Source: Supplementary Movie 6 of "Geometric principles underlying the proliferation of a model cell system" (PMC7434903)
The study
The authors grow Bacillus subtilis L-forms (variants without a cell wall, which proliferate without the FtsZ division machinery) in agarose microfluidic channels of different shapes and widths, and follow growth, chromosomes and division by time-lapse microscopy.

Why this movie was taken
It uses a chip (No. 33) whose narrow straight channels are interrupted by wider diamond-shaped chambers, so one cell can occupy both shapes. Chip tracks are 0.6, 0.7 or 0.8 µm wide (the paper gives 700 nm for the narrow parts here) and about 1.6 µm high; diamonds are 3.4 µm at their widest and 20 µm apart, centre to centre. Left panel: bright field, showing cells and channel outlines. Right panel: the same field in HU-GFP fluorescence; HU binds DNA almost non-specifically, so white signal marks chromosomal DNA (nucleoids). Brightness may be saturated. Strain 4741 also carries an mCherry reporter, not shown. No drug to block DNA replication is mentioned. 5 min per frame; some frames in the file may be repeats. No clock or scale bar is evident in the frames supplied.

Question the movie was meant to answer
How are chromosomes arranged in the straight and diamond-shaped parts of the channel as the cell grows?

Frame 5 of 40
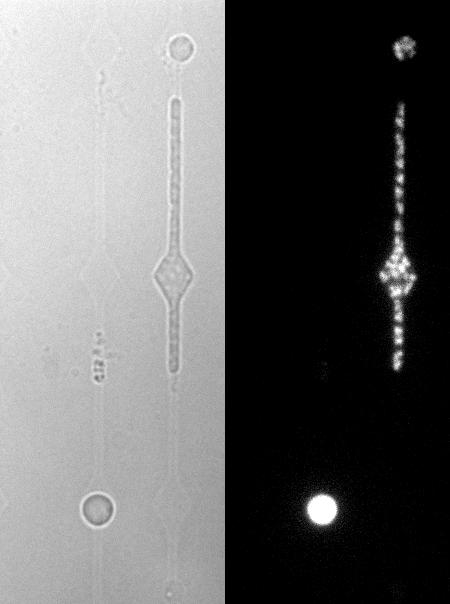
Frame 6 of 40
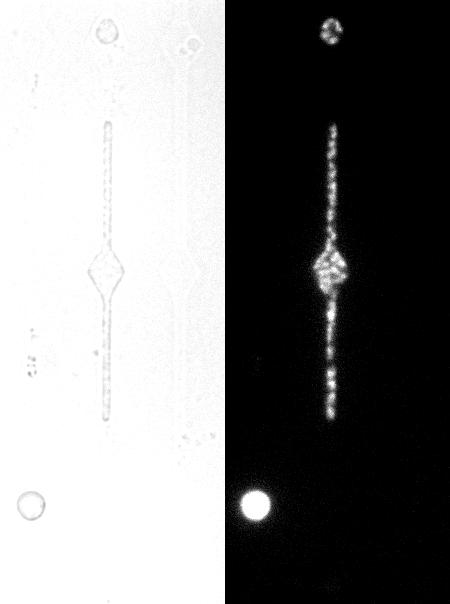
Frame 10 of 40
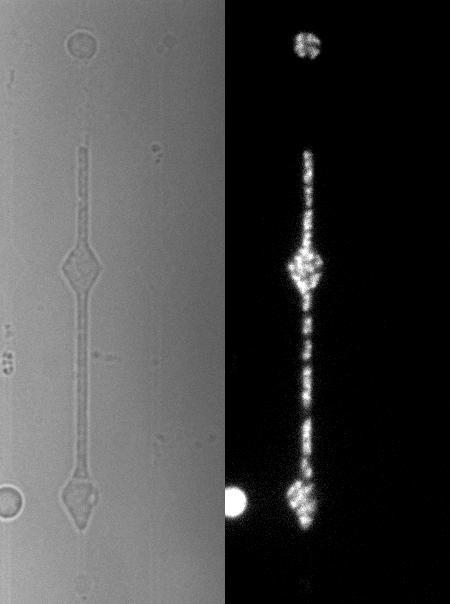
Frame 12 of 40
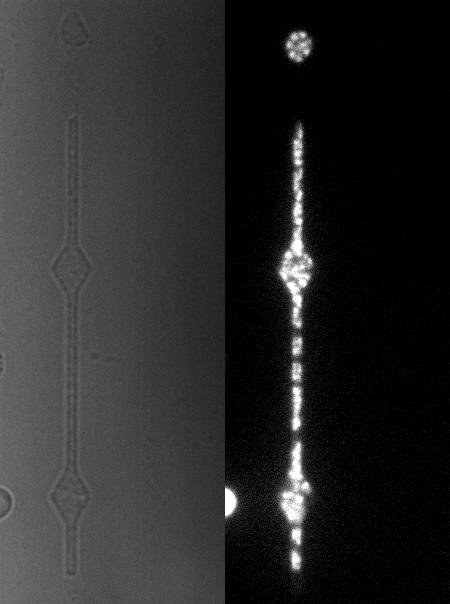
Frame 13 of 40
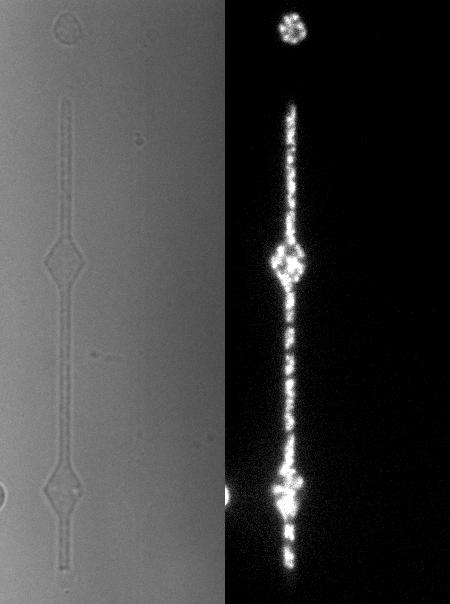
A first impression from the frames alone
Separate bodies appear at the step from narrow track to chamber, not along the straight track. Seen: new or detached-looking bodies appear just beyond an arm tip at chamber mouths in frames 4 and 8. In frame 15 a tapered DNA tail, a gap and a blunt arm end lie near the upper mouth. No comparable break appears inside the straight tracks in these frames. Known: a liquid-like thread that leaves a confining tube can snap off at the step because curvature drops abruptly. Inference: FtsZ-independent division may be positioned by geometry, with the track holding the membrane tube stable and the mouth triggering pinch-off. Scission is never caught, and frame 15 closes again in frame 16.

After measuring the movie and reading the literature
Wall-less cell sheds its tip entering chambers
In one movie of one wall-less bacterium, the tip came off as a separate DNA-containing body both times it first reached an empty wider chamber (2 of 2), but the cut itself was not filmed, and neither of two later entries into occupied chambers gave a clear cut.

What could not be tested comes first. Scission falls between 5-min frames, no other cell in this chip was supplied, and there is no membrane dye, varied mouth or growth-matched uniform track. The cause is therefore inferred.

Wall-less Bacillus subtilis divides without FtsZ. The paper shows that narrow tracks suppress division (7 events in 37 cells over 5 h) and that cells leaving a track bleb or "bubble" out. Does a wider chamber in mid-track place the cut?

Two separations are real. Between frames 3 and 4 a pear-shaped body with DNA appears in the upper diamond, its point at the mouth, facing the rounded arm tip 1.6 µm away; by frame 5 it is a free sphere. Between frames 7 and 8 the lower arm, having just reached the lower mouth, retreats about 4.5 µm while a two-lobed body appears in the diamond. The remaining cell shrinks by about 9% and 13%, and cell plus body exceeds the earlier cell by about 3% and 8-13%, within its growth in other intervals. The bodies are most simply the cell's own tips.

The location is less certain. Event 1 fits the mouth. In event 2 most of the gap lies in the track. The frame 15 gap is 1.4-2.6 µm inside the track and closes in frame 16, so I do not count it.

Several results go against a general rule. Entries into chambers already holding a body gave no clear cut (0 of 2), and no outline break is seen at the mouths in frames 16-40, although contrast there is poor. In Movie 4 the one exit to the gutter stayed mostly continuous. Breaks also occur inside straight channels in Movies 3, 5 and 13. Debris sits in the upper neck before event 1, and the authors name such irregularities as a source of randomness.

The paper prints the upper body in Fig. 3e and Supplementary Fig. 3c, omits the frames with the detached lower body, and discusses only nucleoids for this chip in the passages read. Its blebbing at channel exits is the same kind of event. Searches found droplet, vesicle and pearling analogues but no L-form cut at a step.

Verdict: a new case of a known kind. In one cell, 2 of 2 first entries into an empty chamber shed the tip. That geometry positions the cut is a hypothesis, not a finding.

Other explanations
1. Local irregularity or debris nips the tube near the mouth. About 0.23. For: small debris in the upper neck in frame 3, before event 1; frame 15 gap and recurring DNA gaps near registered y 85-95 (frames 17, 20, 25, 26) lie close by; the paper cites casting irregularities and membrane fibres; in Movie 13 a tube is split at a dark speck by frame 50. Against: two different mouths.

2. Ordinary L-form division from excess surface area, coinciding with chambers by chance. About 0.15. For: breaks occur without a step in Movies 3, 5 and 13; event 2 gap is mostly in the track. Against: about 0.2 in-channel divisions per narrow-channel cell in 5 h makes two in 35 min unexpected; but that comparison is post hoc, and the paper's count excludes channel-end exits.

3. Bodies arrived from elsewhere. About 0.04. The upper chamber is at the field edge. Against: apex faces the arm, cell area falls, no in-focus neighbour below.

4. Movie artefact. About 0.03. Contrast and field position jump, bright field saturates in frames 6-9 and 16; but bodies show in both panels over many frames.

Frame 15: a transient DNA-free stretch or abutting cell ends are as likely as a cut that healed.

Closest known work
Nearest opened: PMC7434903 (source). Same organism, same movie; L-forms stay mostly undivided in narrow tracks and bleb on leaving. Left as new: only that, in one cell, 2 of 2 first entries from a track into an empty mid-track diamond gave a detached body, a point not discussed in the passages read.
PMC6555794 (opened at passages): droplet formation in confinement at low capillary number, citing step-emulsification papers; liquid drops, not cells.
Not opened, abstracts only: PMC5123018 (Listeria L-forms, vesicles and pearling, no channel step); PMC10963365 (Gram-positive protocells, reproduction shaped by environment); PMC8252472 (vesicle division set by geometry and osmolarity); PMC10055132 (step emulsification of droplets).
Searches found no report of wall-less cells cut at a track-to-chamber step; only openly licensed titles and abstracts were searchable, so absence is weak.

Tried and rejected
Outside arrival of the lower body: no in-focus neighbour below the diamond in frame 7. Artefact: both panels agree over many frames. Frame 15 as a third mouth cut: gap 1.4-2.6 µm inside the track and closes, not counted. Re-fusion: a dividing line is seen in frames 10-11; its later loss could be fusion or low contrast. "No breaks in straight channels" as a general rule: contradicted by Movies 3, 5 and 13. "Any widening cuts": not supported by 0 of 2 occupied entries and 1 of 1 gutter exit in Movie 4. On-axis bright-field kymograph and close-ups of later DNA gaps: no later cell boundary resolved; the method has not been shown to find one at that contrast, so this negative carries little weight.

